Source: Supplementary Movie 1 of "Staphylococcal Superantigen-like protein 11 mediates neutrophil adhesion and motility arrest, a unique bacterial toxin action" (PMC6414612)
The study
The authors add SSL11, a protein secreted by the bacterium Staphylococcus aureus (MRSA strain USA300), to dHL60 cells and test what it does to their adhesion and movement. dHL60 cells are human HL60 leukaemia cells differentiated with DMSO into neutrophil-like cells; they are grown in suspension.

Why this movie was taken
It is the untreated control for a companion movie in which cells receive 80 nM SSL11. Here dHL60 cells are alone in a fibronectin-coated plate, with no SSL11 and no chemoattractant. Single panel, described as DIC (transmitted light, greyscale), with no fluorescent marker. One image every 10 s for 30 min on a 37 °C heated stage (181 frames). No clock or scale bar is visible in the two frames checked, and the pixel size is not given. Identification rests on the file caption and file order; the frames checked carry no treatment label.

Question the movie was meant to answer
How do untreated dHL60 cells behave on a fibronectin-coated surface over 30 min, in position, shape and contact with the surface?

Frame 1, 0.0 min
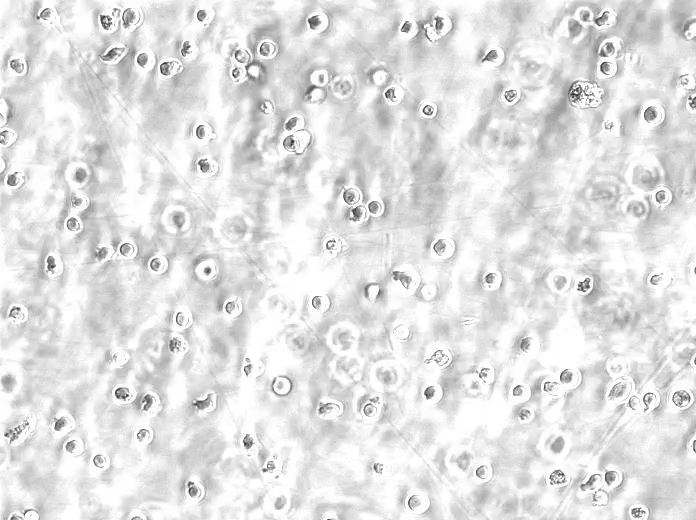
These dHL60 cells are human leukaemia cells pushed by DMSO toward a neutrophil-like state, and here they meet fibronectin with neither SSL11 nor chemoattractant. In neutrophils and related cells, integrins grip fibronectin, actin polymerisation pushes out a leading edge, and myosin II contracts the rear; crawling requires the grip to form and then let go. Even without a gradient, such cells can polarise and wander. SSL11 is known from other work to bind sialylated glycans such as sialyl Lewis X on leukocyte surface proteins, so this control sets the baseline of attachment, shape change and movement against which its effect can be judged.

At the start, most cells are compact and round, as expected of cells grown in suspension that have spread little. A minority are elongated or carry a small protrusion or bleb on one side, so the cortex is not uniformly quiet. Several cells appear as blurred rings, probably lying above the focal plane and not yet settled on the plate. Some touch in pairs or small groups, and a few coarse, granular bodies may be dying cells or aggregates. One frame cannot show which cells are anchored; displacement over time will test that.

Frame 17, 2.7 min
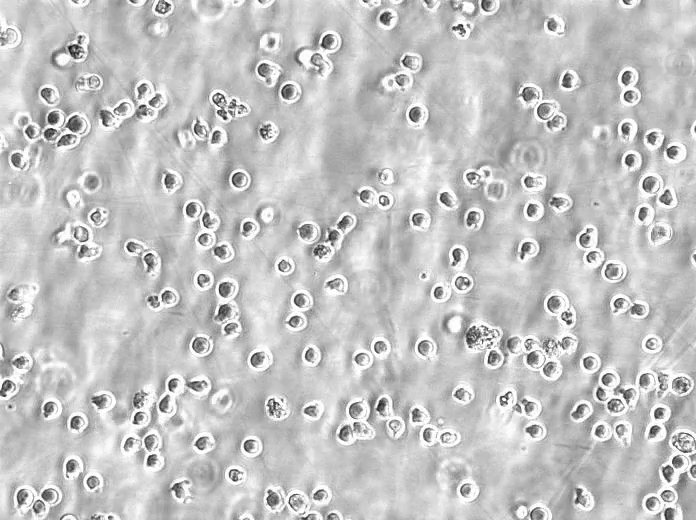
Cells are settling onto the plate, and a few have already stopped there while most are carried along. Many more are now in sharp focus and fewer appear as blurred rings, as expected if gravity is bringing suspended cells down to the fibronectin. Most of them, with the large granular aggregate, travel the same way, toward the lower edge of the field, while scratches in the plate stay put. The aggregate covers roughly a dozen cell diameters in under three minutes, which is faster than neutrophils usually crawl, and an inert clump cannot crawl at all. Fluid flow, probably convection or residual currents from loading, is therefore carrying them.

At least three bodies resist it: a cell with a smaller partner from about 1 min, and two round cells from about 1.5 to 2.2 min, as neighbours sweep past. Attachment thus starts within minutes of contact, although integrin grip and non-specific sticking would look alike.

Most cells stay round with small one-sided protrusions, and none shows a broad, spread leading edge. More now touch in chains and clusters, probably because settling crowds them together, though cell–cell adhesion could help hold them.

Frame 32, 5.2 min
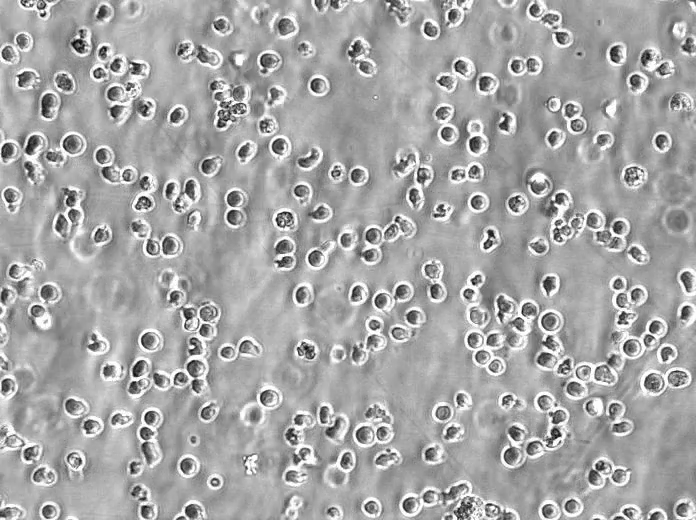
The cell population is splitting by how firmly it holds the plate: most cells still drift, some are slowed, and roughly one in eight now keeps its place for two minutes or more. A clump of granular, possibly dying bodies drifts in near the start of this interval and lodges by about 3.2 min; cells then slide past or collect against it, so flow does not move everything. A large round cell riding the drift also stops, at about 4.3 min, and then holds its place, whereas the large aggregate travels roughly nine cell diameters with the flow.

One angular, pointed cell moves about half as fast as a neighbouring pair or less. It may be dragged back by short-lived bonds to fibronectin, or simply lie closer to the plate, where flow is slower. Holding still does not by itself show integrin grip, since dying cells can stick non-specifically.

More cells are now in focus, and chains and clusters are more common, consistent with continued settling. Some cells are pear-shaped or angular, suggesting active cortical actin, but none has clearly flattened or begun crawling.

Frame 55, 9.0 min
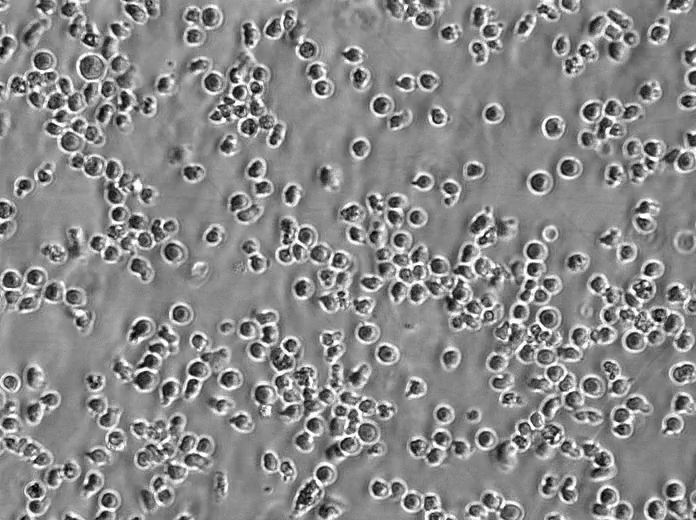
The cells are now gathering around fixed points on the plate, and the first of them are spreading on it. The granular clump has stayed in place and is ringed by cells. A large round cell elsewhere has also stayed put throughout, and by the end a chain of neighbours abuts it. Free cells still pass through, but the typical 10 s step falls from over half a cell diameter at the start to nearer a third or two-fifths, because more cells are held or obstructed and perhaps because the current is easing.

More cells are in focus and very few blurred rings remain, indicating that settling is nearly complete. Growth around held bodies points to capture: drifting cells probably jam against an obstacle or stick to it. Neutrophils can bind one another through selectins and β2 integrins, but unlabelled cells cannot show whether that happens here.

From about 6.8 min one cell stops, loses its bright rim and spreads a thin, irregular sheet, and another flattens near 8.3 min. In other work, rounded dHL60 cells look bright-edged and spread ones dark and irregular [PMC2892486]. These few therefore seem to have real contact with the plate, probably through integrins; most others stay rounded.

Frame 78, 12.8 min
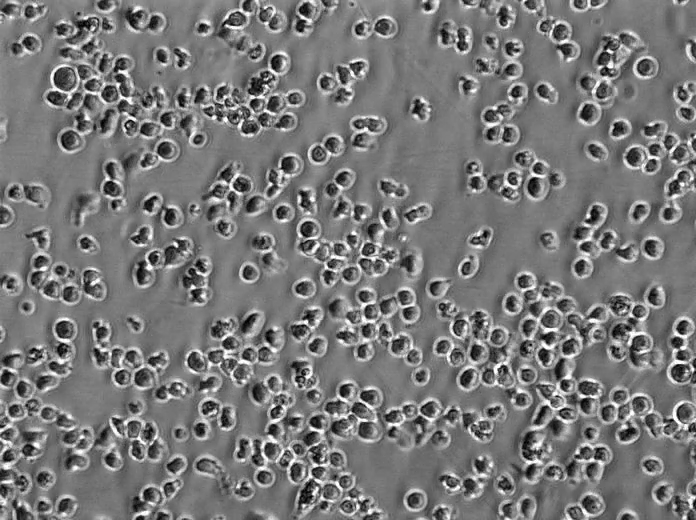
A cell has polarised and begun to crawl on the plate while the clusters around the anchors remodel. It is thin and almost without a bright rim, with a broad, reshaping fan at its upstream end and a narrow tail behind, the form of a migrating neutrophil. Between about 10.5 and 12.7 min its front moves roughly one and a half cell diameters against the drift, so flow cannot be moving it; actin protrusion at the front with traction on the plate is the likely cause. Fibronectin, without chemoattractant, is thus enough for at least one cell here.

Most cells do otherwise. The round cell held earlier still has not moved, but the chain that abutted it has dispersed. In the densest raft, cells regroup repeatedly, so bonds between cells are probably weak, or the cells simply jam under the flow. The granular clump remains fixed, and another cluster keeps its core while new arrivals extend it. A small two-lobed body has also held since about 11 min in mostly open space; its unvarying outline suggests a dead cell or fragment as much as a living one.

Most cells stay rounded or pear-shaped, and drift still dominates displacement.

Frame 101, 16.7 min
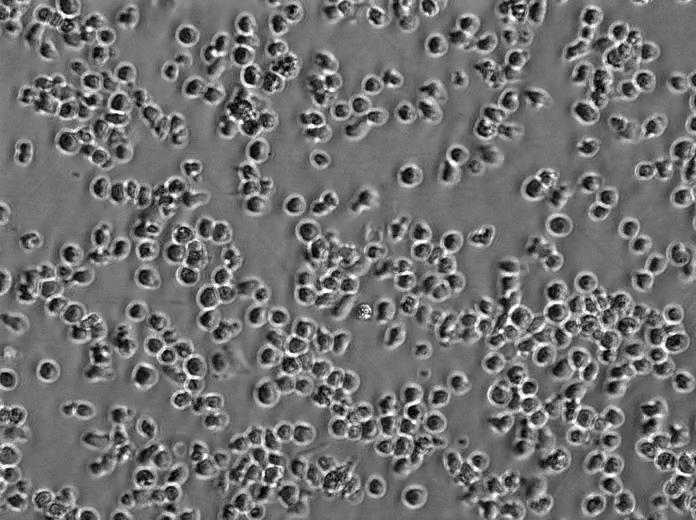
At least two flattened cells are now crawling against the drift, so some hold on the plate has become traction. The fan-shaped cell narrows and draws its tail about two and a half cell diameters upstream by about 15.8 min, slipping in among its neighbours. Another, with a broad thin margin, travels a similar distance upstream and sideways from about 13.5 to 16.2 min and then leaves the field. At nearly one cell diameter per minute, such movement is plausible for neutrophil-like cells, and its direction rules out passive carriage. In migrating neutrophils, integrin bonds under the front provide traction while myosin II releases the rear; the movie shows the motion, not these molecules.

Other bodies are held but inert. The isolated two-lobed body is still in place: passing cells collect against it around 14 to 15 min, then move off, and its outline never changes. The large round cell held since about 4.3 min also remains. The pale granular clump breaks up or is covered by about 15.5 min, while a dark clump that lodged beside it stays within about one cell diameter from roughly 14.2 min.

The densest raft persists while many members shift. Most cells remain rounded, and free ones still drift, more slowly than at first.

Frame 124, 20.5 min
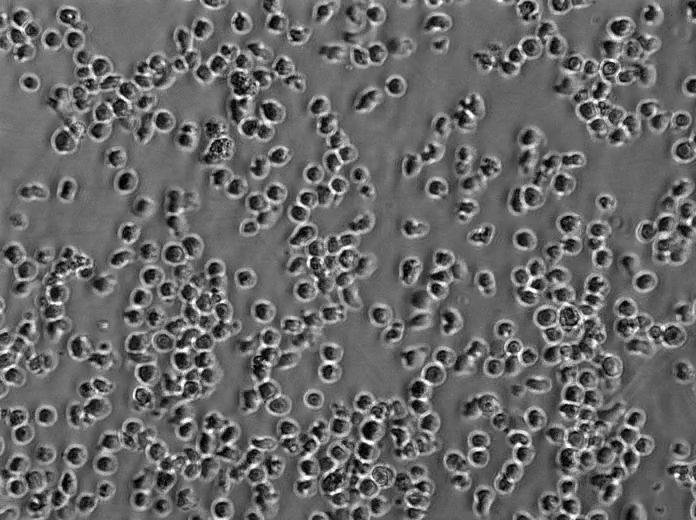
The densest raft is coming apart, so its cells hold one another only weakly. By about 18 min gaps open through it, and from about 18.7 min a narrower column remains, elongated along the earlier drift. Flow probably strips cells from the flanks while those behind an obstacle are sheltered. A granular cell occupies nearly the same spot in this column from 18.7 min and may be an anchor, although one body could have replaced another. Elsewhere, a separate raft builds by about 18 min and keeps its site as its outline changes, so cells redistribute among holding points.

A minority of cells stay active on the plate. In open space, one thin cell from about 17.3 min keeps extending and reshaping a broad margin, and moves about one cell diameter across the flow by about 18.7 min; another flattens near 18 min. They probably protrude on short-lived plate contacts rather than roll.

The two-lobed body is still fixed: a neighbour touches it near 17.3 min and leaves, its outline unaltered, so it looks inert. A large round cell also stays put without flattening. Holding, spreading and crawling are therefore separable states here, and most cells stay rounded.

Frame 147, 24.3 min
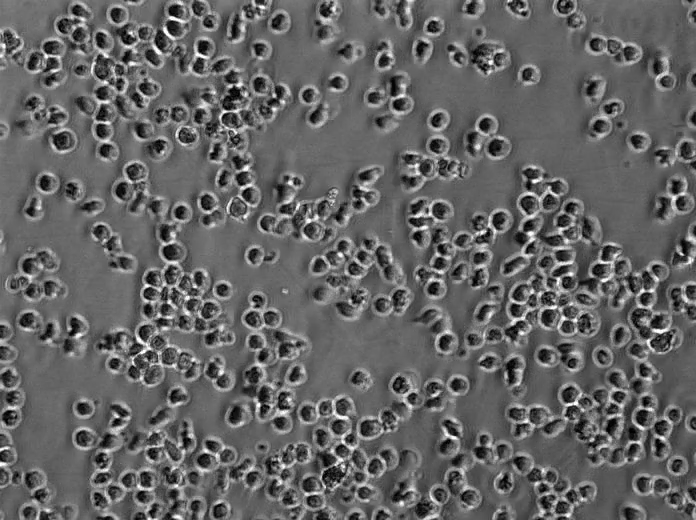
Retention is now organising the crowd: some held cells keep their places while most of their neighbours are exchanged. In one raft, a large round cell stays fixed for the whole interval as the surrounding column breaks up and reforms into a broader cluster. A granular cell beside it shifts about one cell diameter by 21.2 min, then also holds. Another round cell stays fixed at the head of a separate raft, on its upstream side, while that raft loosens and repacks. These cells probably act as obstacles that slow or shelter arriving cells, which strengthens the case for capture by weak contact or jamming. The typical 10 s step is now only about a fifth of a cell diameter, against over half at the start, so slowing and obstruction affect most of the population.

The dark granular clump and the large round cell held since about 4.3 min remain in place too. The fixed round cells neither flatten nor advance, so their grip is not coupled to crawling. A few other cells do flatten: from about 21 min one thin, dim-edged cell keeps roughly one site while it elongates, broadens and regrows a narrow tail. Its cortex is evidently active, but it makes little net progress; most of its neighbours stay rounded.

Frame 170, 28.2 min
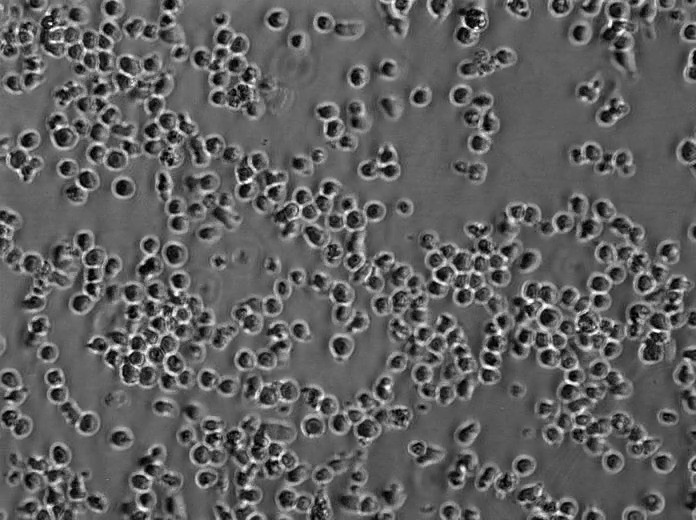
Single held cells still outlast the groups that gather around them. Beside the cell-poor area in mid-field, a round cell stays fixed for the whole interval. Its neighbours pack into a compact double row by about 26.8 min and loosen into a chain by 28.2 min. A granular cell touching it is nearly fixed too, but eases away by less than a cell diameter. The round cell held since about 4.3 min and the one at the head of the large raft also stay put, so their hold lies mainly with the plate, while most cell contacts remain exchangeable.

Upstream of the cell-poor area, rounded cells pack tightly into a new raft by 27.5–28.2 min, as expected if drifting cells jam, though weak stickiness could contribute. Retention is not always permanent: a dark granular clump near the downstream edge slips about two cell diameters.

Spreading is limited and can reverse. Two thin, dim-edged cells lie side by side and reshape until about 25.5 min, and beside a raft a drop-shaped cell flattens near 27 min, then looks rounder again within a minute. These cells probably protrude without lasting adhesion. Most cells stay rounded, so fibronectin alone supports only occasional spreading here.

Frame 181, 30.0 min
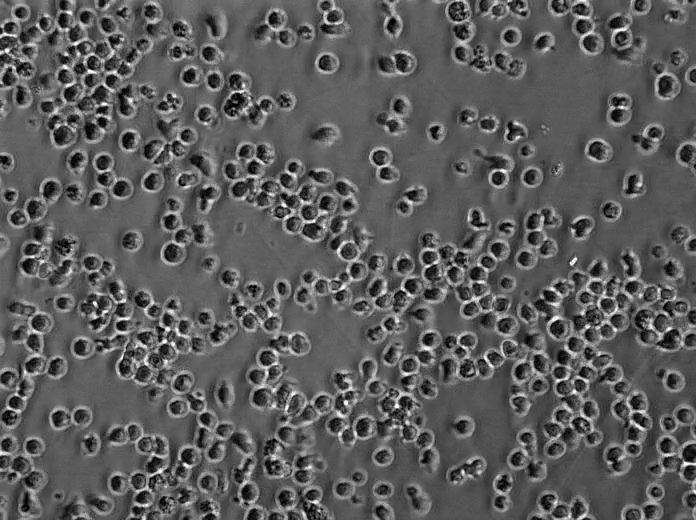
The system ends as it ran through the middle of the movie, with a minority held to the plate and most cells loosely trapped or carried past. One large round cell keeps its place throughout: neighbours queue on its upstream side at about 28.8 min, it stands free by 29.3 min, and a short new column has gathered there by 30.0 min. A second large round cell, farther upstream, is also fixed, and arrivals pack into a tight raft behind it. Queues that form, clear and reform fit drifting cells jamming against an obstacle better than lasting cell–cell bonds, though brief, weak stickiness may help. The granular clump upstream is nearly fixed too, so holding still does not prove integrin grip.

Spreading still occurs at the end. A rounded cell stops in open space, and between about 29.5 and 30.0 min it loses its bright rim and takes on a thin, elongated outline, probably as it flattens onto the plate; the movie ends before it can crawl. After 30 min on fibronectin most cells remain rounded. The untreated baseline is therefore drift, partial retention and only occasional spreading, and any SSL11 effect would have to be separated from that flow.

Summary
DHL60 cells reach the plate in suspension. To crawl, they must settle, grip fibronectin through integrins, and couple that grip to actin protrusion and myosin contraction. This movie shows settling and partial retention in many cells, and spreading with crawling in only a few. At 0 min many cells are blurred and above the focal plane; by about 9 min nearly all are in focus and the field is far more crowded. Fluid flow carries most of them in one direction, even inert-looking aggregates. The typical 10 s step falls from over half a cell diameter in the first 5 min to about a fifth after 15 min, as the current eases or more cells are obstructed. A few bodies are held from 1 to 2 min, and from about 5 min at least one cell in eight keeps its place for two minutes or more. Between 12 and 30 min neighbours jam, loosen and reform around these anchors, so anchors grip the plate more firmly than cells hold one another. From about 6.8 min a small minority flatten. Between 10 and 16 min at least two crawl against the drift at nearly one cell diameter per minute.

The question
The movie answers partly. Position: most untreated cells drift and gather into changing rafts, while a minority stay fixed; one large round cell keeps its place at 24.3 and 30.0 min as its neighbours change. Shape: cells are mostly round in all five frames, with some pear-shaped or elongated and a few thin and spread. Contact: settling is evident between 0 and 5.2 min, retention is partial, and clear spreading is rare. Transmitted light cannot separate integrin grip from non-specific sticking, and flow hides small active movements. In the companion movie with SSL11, about 70–85% of trackable cells hardly move between images, against at most about 30% here, and flattened cells are far more common. That fits stronger adhesion, although the current may differ between the recordings.

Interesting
First, some round cells resist the flow for many minutes without spreading; one holds from about 4.3 min to the end. They may have enough active integrin to anchor but not to signal spreading, or may simply stick: unstimulated dHL60 cells on fibrinogen are described as rounded and non-specifically adherent [PMC2892486]. I am confident of the holding, not its cause. Blocking β1 or β2 integrins, or using a passivated plate, under controlled flow would test this.

Second, cells queue behind held bodies, then disperse. Retained cells may seed accumulation by obstruction or by brief selectin or β2-integrin contacts. I favour jamming, with moderate confidence. Cell-sized inert beads, PSGL-1 or β2 blockade, and stopping the flow would separate these.

Third, a few cells spread and crawl upstream without added chemoattractant. They may be better differentiated, or be primed by fibronectin contact or by signals from neighbours. I am confident of the upstream crawling in two cells, but not of how common it is, since drift and crowding hide most cells. F-actin imaging with interference reflection microscopy in still medium, with CD11b staining as a differentiation marker, would show which cells gain traction.

